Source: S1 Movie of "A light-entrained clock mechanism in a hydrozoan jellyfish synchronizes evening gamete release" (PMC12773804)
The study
The authors describe a newly found jellyfish, Clytia sp. IZ-D, from the Pacific coast of Japan. They change light-dark cycles and temperature, record when the jellyfish release gametes, and test how isolated oocytes respond to a maturation-inducing neuropeptide.

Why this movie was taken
It is part of the basic description of egg release in females. One gonad isolated from a female is filmed; female gonads contain oocytes at different growth stages. Females were mainly of the laboratory strain D-A1, normally kept in 12 h light/12 h dark at 21°C; the exact strain and light history of this gonad are not stated. No peptide treatment is mentioned. Greyscale light microscopy, with no fluorescent marker mentioned; single panel. The movie covers 50 min of real time. The caption says elapsed time, counted from the onset of spawning, is shown on screen, but no clock is visible in the first and last frames. Scale bar 0.5 mm.

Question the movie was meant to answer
What happens to the gonad and its oocytes during the recording, and over what time course?

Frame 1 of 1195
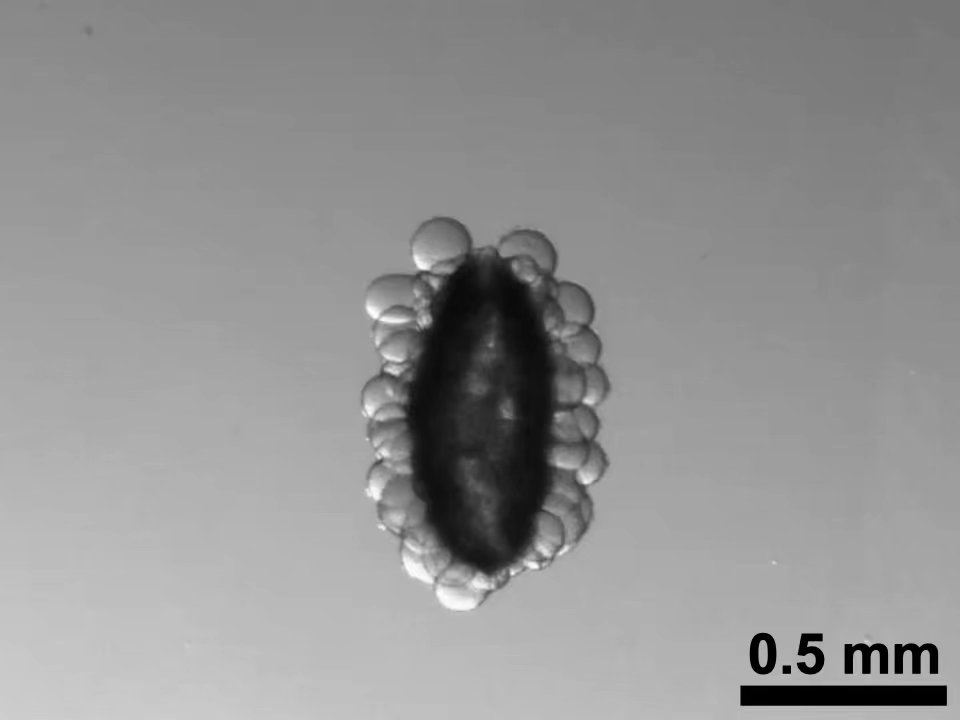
This ovary is a small epithelial sac that stores oocytes of several ages, and it can release the ripe ones without the rest of the jellyfish. In Clytia hemisphaerica, oocytes grow between an inner gastrodermis and a thin outer ectoderm made largely of ciliated, contractile epithelial cells (PMC5756024). There, light cues make neurosecretory cells in the gonad ectoderm secrete maturation-inducing peptides. These act on a receptor on fully grown oocytes, raising cAMP and restarting meiosis; the germinal vesicle breaks down, and the mature eggs later break out through the ectoderm. Clytia sp. IZ-D probably uses the same basic layout. With no peptide mentioned, the recording tests whether, and how fast, the gonad sheds eggs by its own signalling.

At this moment the ovary is loaded and has shed nothing: no egg lies free in the surrounding water. The largest oocytes, about 0.14 mm across, bulge from the flanks and ends, while much smaller, presumably growing oocytes sit between their bases. Several large oocytes carry faint granules along their rims, probably cells of the covering ectoderm, although this soft image blurs them. The opaque core is probably the gastrodermis, seen through its full thickness. No germinal vesicle is clearly resolved in the large oocytes. That would fit maturation already under way, since in C. hemisphaerica germinal vesicle breakdown comes about an hour before release (PMC7053711), but this frame cannot settle it.

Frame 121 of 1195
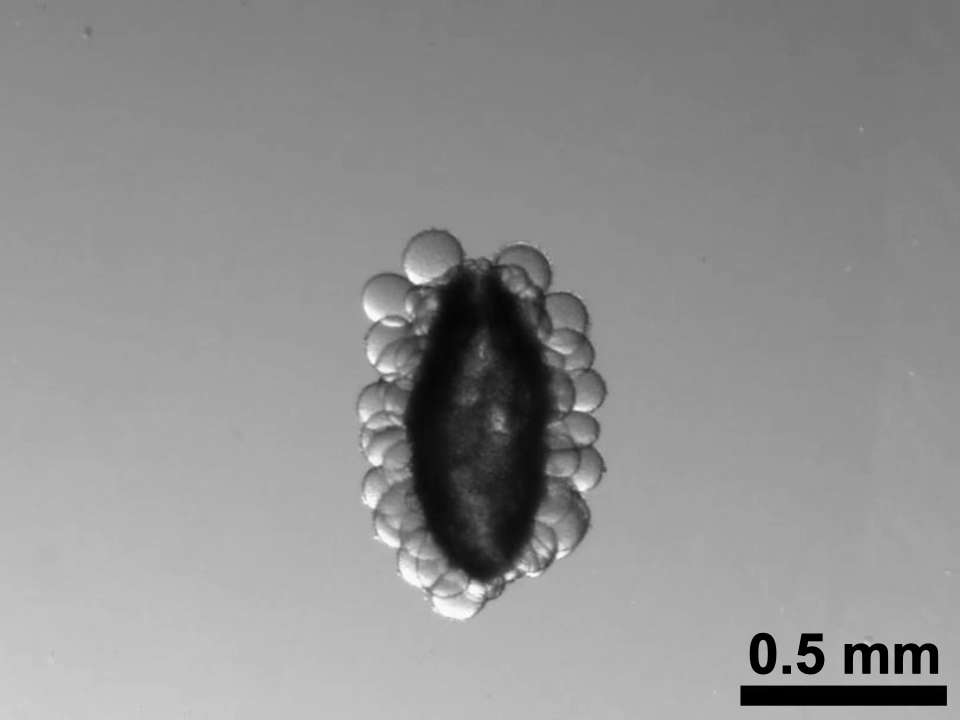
The ovary has released no egg in these first five minutes or so, but it is drawing in slightly and at least one ripe oocyte is rounding up, which fits preparation for release. The opaque core loses about 5% of its outlined area, mostly in width, and its neck becomes more distinct. Mild contraction of the gonad's epithelium could explain this, though a slight roll could too.

Many large oocytes carry a finely beaded rim. The beads show within the first half minute, as soon as the image sharpens, so they are a standing feature of the covering layer and not a new response. They are far smaller than an oocyte and probably are cell bodies of the thin, stretched ectoderm. On the oocyte beside the neck, this beaded layer comes to stand slightly clear of the oocyte's own surface, as if the two were separating.

An oocyte on the other side of the neck has a smooth rim throughout. It changes from an oval, partly pressed against the core, to a sphere that stands out from it, so it may already have lost its cover. It stays in contact with the ovary.

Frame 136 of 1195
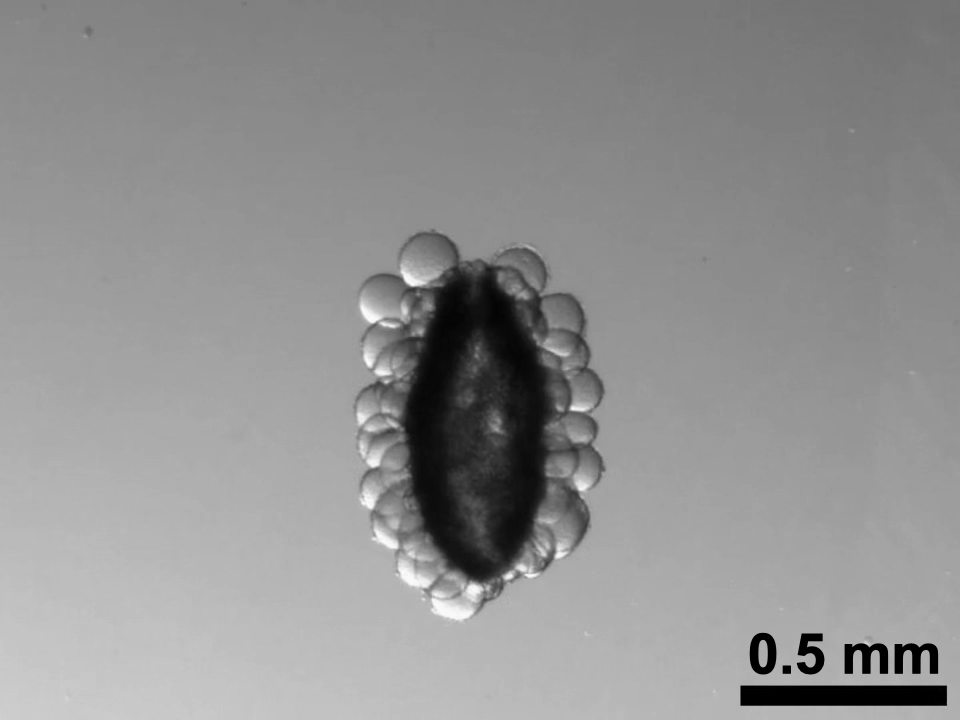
The ovary still has every ripe oocyte attached, and little has changed over these roughly 40 seconds. No egg lies free in the water, and each large oocyte keeps its place against its neighbours; the whole organ has only drifted slightly. The beaded outlines persist, most clearly on the oocyte beside the neck, where the beaded layer stands slightly clear of the oocyte. They are therefore a lasting state of the surface, probably of the stretched ectoderm, rather than a brief twitch.

The core stays spindle-shaped, with no quick squeeze or relaxation. That fits either a slow, sustained contraction or a slight earlier roll of the ovary, so the cause remains open. If release depends on rupture of the ectoderm, as in other hydrozoans, no beaded oocyte has visibly reached that point. The smooth oocyte on the other side of the neck may be past it, yet it remains in place, so loss of the cover need not free an egg at once.

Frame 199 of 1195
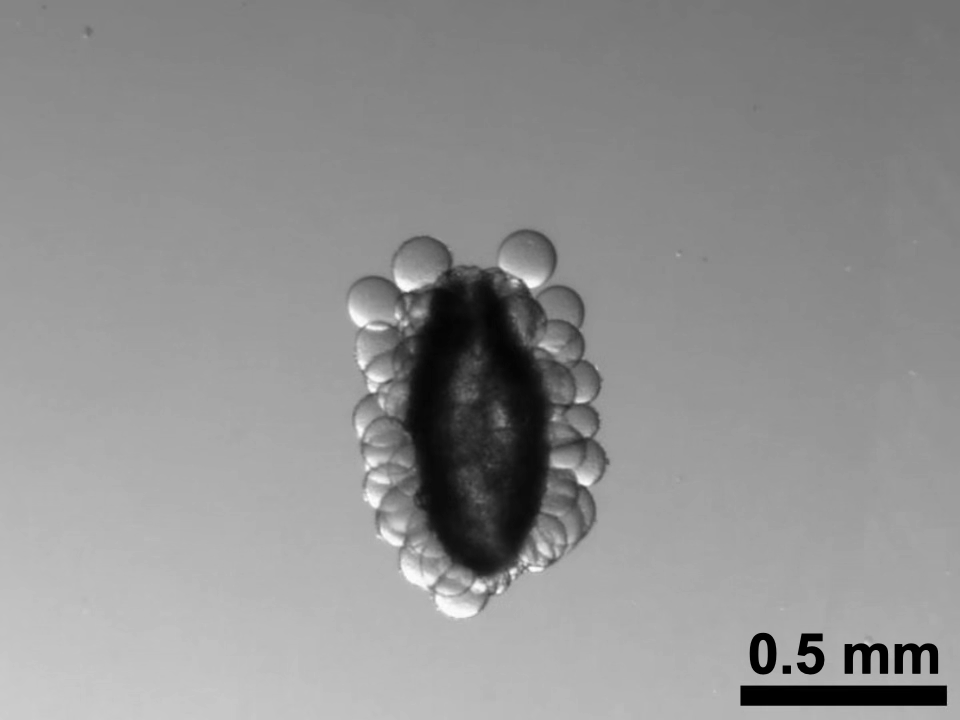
Ripe oocytes around the neck of the ovary are emerging through the ectoderm, though none has come free. Over about two and a half minutes, one beside the neck loses its beaded, loosely fitting rim within the first 40 seconds, while it still sits low. It then rises slowly as a smooth sphere until it touches the ovary only at its base. Its neighbour passes through a squared-off shape while beads remain on one side only, then rounds up as they disappear. The likely cause is that the stretched ectoderm opens over the oocyte and slides back toward its base, letting it round up. Loss of the cover comes before the rise, and the rise is gradual rather than a sudden burst.

The smooth oocyte on the opposite side of the neck also moves outward, as expected if it lost its cover earlier.

The core shortens by about 2 to 3% and its neck becomes more distinct, so contraction may help push, though tilting remains possible. Oocytes along the flanks mostly keep their beaded covering, so release is not synchronous.

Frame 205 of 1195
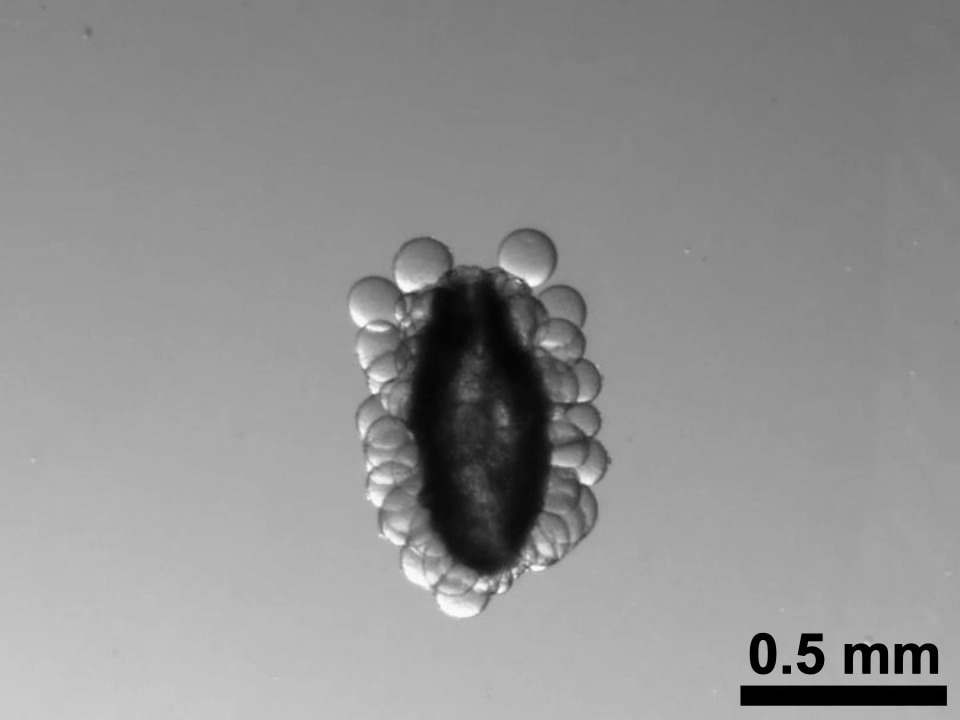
The ovary holds steady over these 15 seconds or so: no egg comes free, and the oocytes protruding at the narrow end stay attached without measurable further rise. The whole organ drifts very slightly, carrying its oocytes with it. Extrusion is therefore slow on this timescale, or it pauses once an oocyte has rounded up. The remaining hold is probably a collar of ectoderm or a sticky contact at the oocyte's base, though neither is resolved here.

The oocytes around the neck also differ in their covering. One has a clean, smooth edge, while another, bulging almost as far on the opposite side, still carries fine beads along its rim. Protrusion alone therefore does not show that the ectoderm has opened; loss of the beaded rim is probably the better sign. The core keeps its shape, so no pulse of contraction is pushing eggs out at this moment.

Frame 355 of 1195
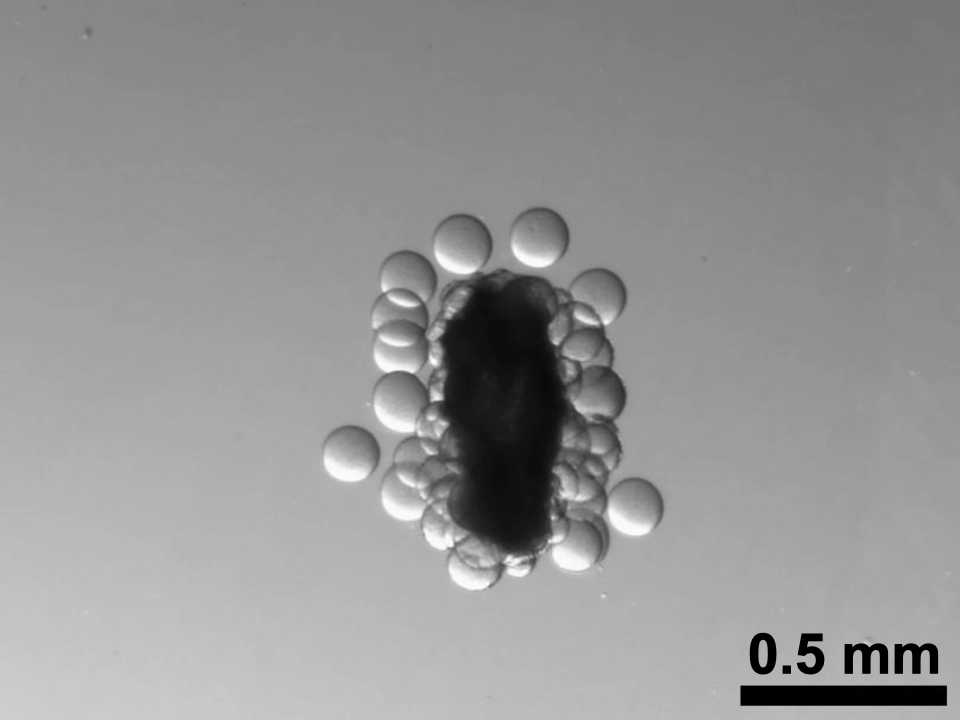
The ovary has begun spawning: ripe eggs leave one by one while the organ contracts, and the movie's own label puts onset within this six-minute interval. The first clearly free egg pushes out of one flank within about a minute, then separates over the next minute or two; another follows on the opposite flank. Exit can thus be faster than the gradual rise beside the neck.

The oocyte that kept its beaded cover beside the neck now shows how it is uncovered. The oocyte is first squeezed into an oval, its beaded layer clears one edge, slides across the top to the other side and collapses into a small flap at the base, all in little more than a minute. The egg rounds up as the layer goes, then moves away. This is the clearest evidence here that the ectoderm opens on one side and slips off, probably by its own tension, rather than dissolving. Crumpled tissue left nearer the core is probably recoiled ectoderm with smaller growing oocytes.

The core narrows by about 15%, shortens by about 5% and becomes much more opaque. Rolling could narrow it but would not readily shorten it as well, so sustained contraction of the muscle-bearing epithelium is the better explanation; these cells carry myofibrils in C. hemisphaerica (PMC5756024). Released eggs stay nearby, so expulsion is gentle.

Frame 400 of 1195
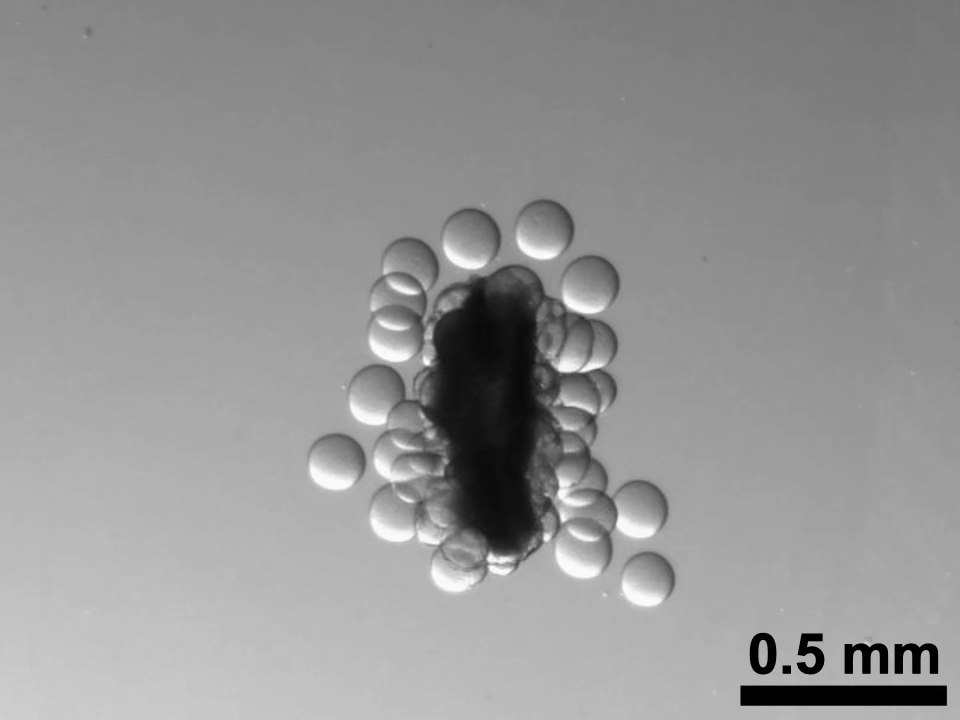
The ovary continues shedding ripe eggs one at a time. Over just under two minutes, one egg near an end of the ovary slides from behind its neighbour, moves slowly outward, then separates fully in the last 15 to 20 seconds or so. It keeps its round shape and the same 0.14 mm diameter as earlier eggs, so little force seems to act on it once it is out. Along the same flank, several crumpled outlines give way to smooth, overlapping spheres, probably more eggs losing their ectodermal cover, though overlap hides which are already free.

The opaque core narrows late in the interval while its length changes little, as oocytes on both flanks shift and nearby eggs are nudged outward. This fits a roll of the ovary, with muscle-like contraction of its epithelium possibly contributing. Smaller oocytes stay against the core; a few seem to contain a rounded inner body, possibly the germinal vesicle of an immature oocyte, which would fit selective release of mature ones.

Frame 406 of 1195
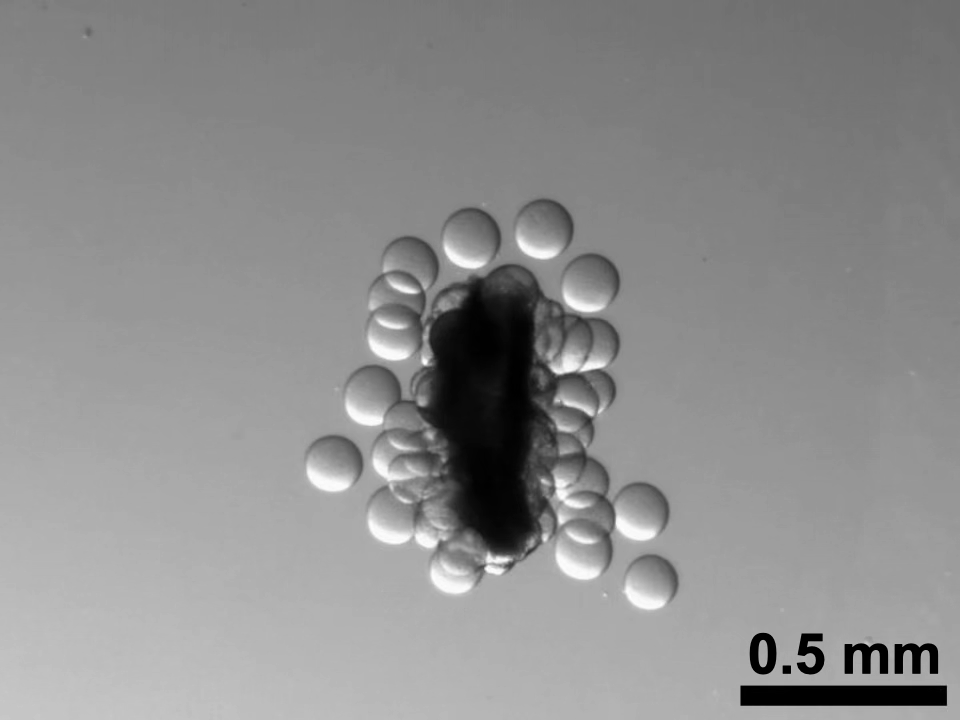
The ovary frees no further egg over these 15 seconds or so, which fits release as separate events spread over minutes rather than one continuous outflow. The overlapping smooth eggs along both flanks keep nearly the same order, although those on one flank shift slightly against each other. Any that are still attached are therefore leaving slowly.

Several free eggs beside that flank and near the opposite end drift about 10 µm or less away from the ovary, while those around the other end barely move. The core also shifts slightly and its edges change a little. A small roll or weak contraction of the gonad, displacing nearby water and eggs, probably explains both, but there is no strong expulsive squeeze.

At least one rounded body I took for a possible germinal vesicle, near the end of the ovary, may instead be the lens-shaped overlap of two transparent oocytes, weakening that evidence for selective release.

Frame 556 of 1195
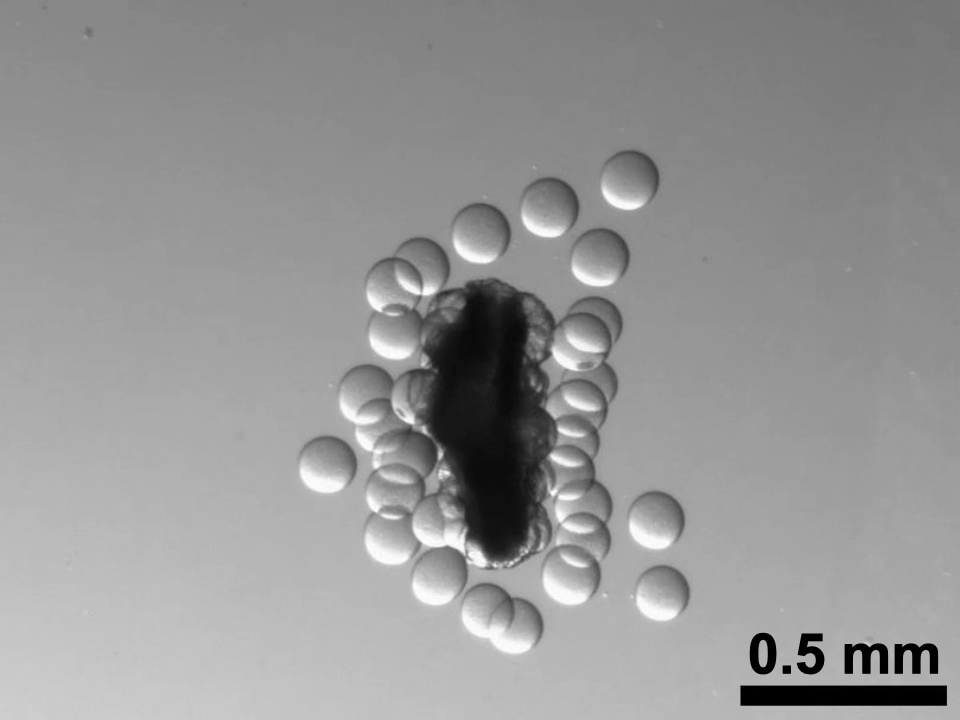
The ovary completes most of its shedding in this interval, about 7 to 13 minutes after onset by the movie's own label. A ripe egg still overlapping one end leaves within the first minute and slips in among eggs already outside. Over the next minute, it or a neighbour it displaces moves about 0.2 mm farther out, then nearly stops; eggs this small cannot coast in water, so a short local flow or an egg sliding off another must carry it. At the other end, two eggs slide out more slowly and clear the tissue around the 10-minute label. Over the last two minutes, I see no clear new release.

The free eggs now form a loose ring, while the ovary keeps a lumpy rim of small, uneven bodies, probably growing oocytes under recoiled ectoderm. Their retention fits selective release of ripe oocytes. One larger rounded body remains against a flank, so a late release is still possible. The core stays narrow and opaque without a further squeeze, so the organ holds the contracted state it reached early in spawning while these eggs come out. That suggests steady tension in the wall, not repeated pulses, acting together with local opening of the ectoderm.

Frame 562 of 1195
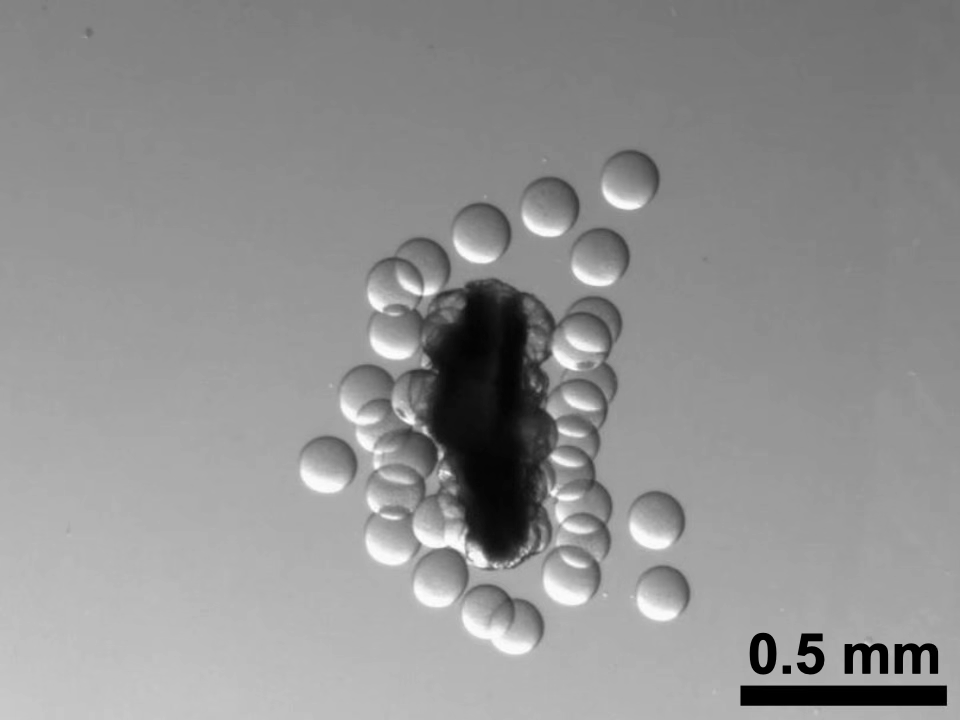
The ovary stays quiet over these 15 seconds or so. No egg separates, and the opaque core and its lumpy rim of presumed growing oocytes keep their shape, so no new contraction is visible. Free eggs shift by only a few micrometres, many of them together with neighbours, which suggests slow drift in the water rather than fresh expulsion.

The large rounded body on one flank stays pressed against the ovary, and so does the smooth egg partly overlapping the rim near the end opposite the original neck. Either could still be held by ectoderm or could be a free egg lying above or below the tissue; their lack of independent movement does not settle which. This pause extends the quiet spell of the preceding two minutes and fits a spawning wave that is nearly spent, probably because few ripe oocytes remain. It is too short, though, to rule out a late release.

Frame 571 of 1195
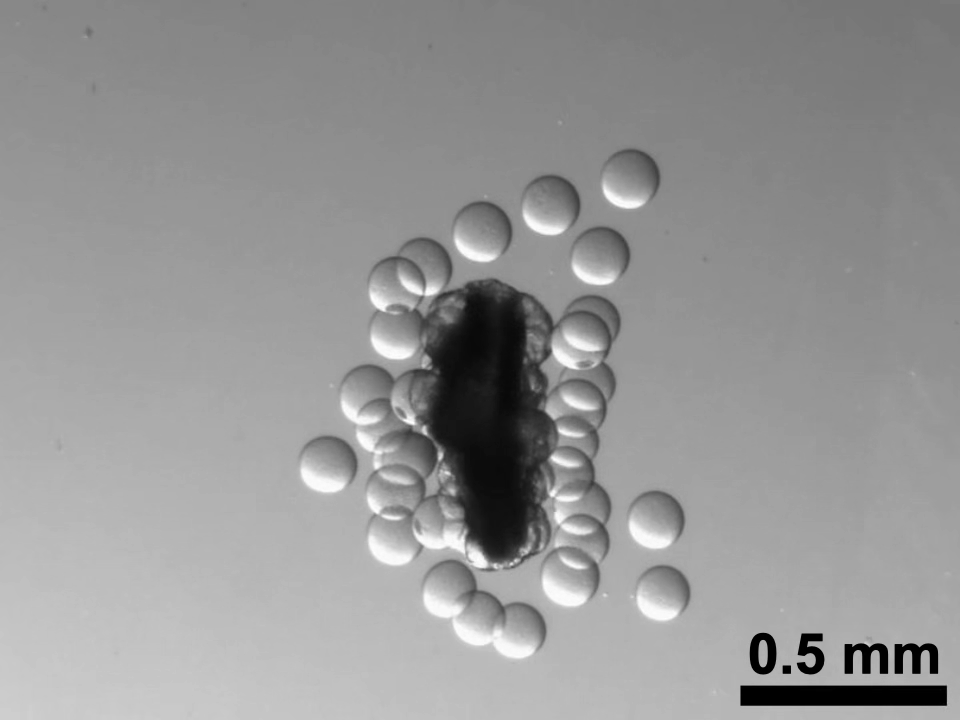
The ovary releases no further egg over these 23 seconds or so, which extends the lull and fits a nearly spent spawning wave. The large rounded body on the flank and the smooth egg overlapping the rim near the end opposite the original neck both stay in place, so whether they are still held remains open.

The visible change is among eggs already outside. Just beyond that end, one egg moves about 30 µm away from the ovary while its neighbour shifts about 20 µm sideways toward it, so the loose pair and single become an evenly spaced chain of three. The movement is steady, a little over 1 µm per second for most of the interval. Because the first two eggs converge, a simple push from the ovary explains this poorly. Eggs lying at different depths may be slipping off one another and settling, or a small local flow, perhaps from cilia, may be carrying them. Most other eggs barely move, and the core shows no clear squeeze.

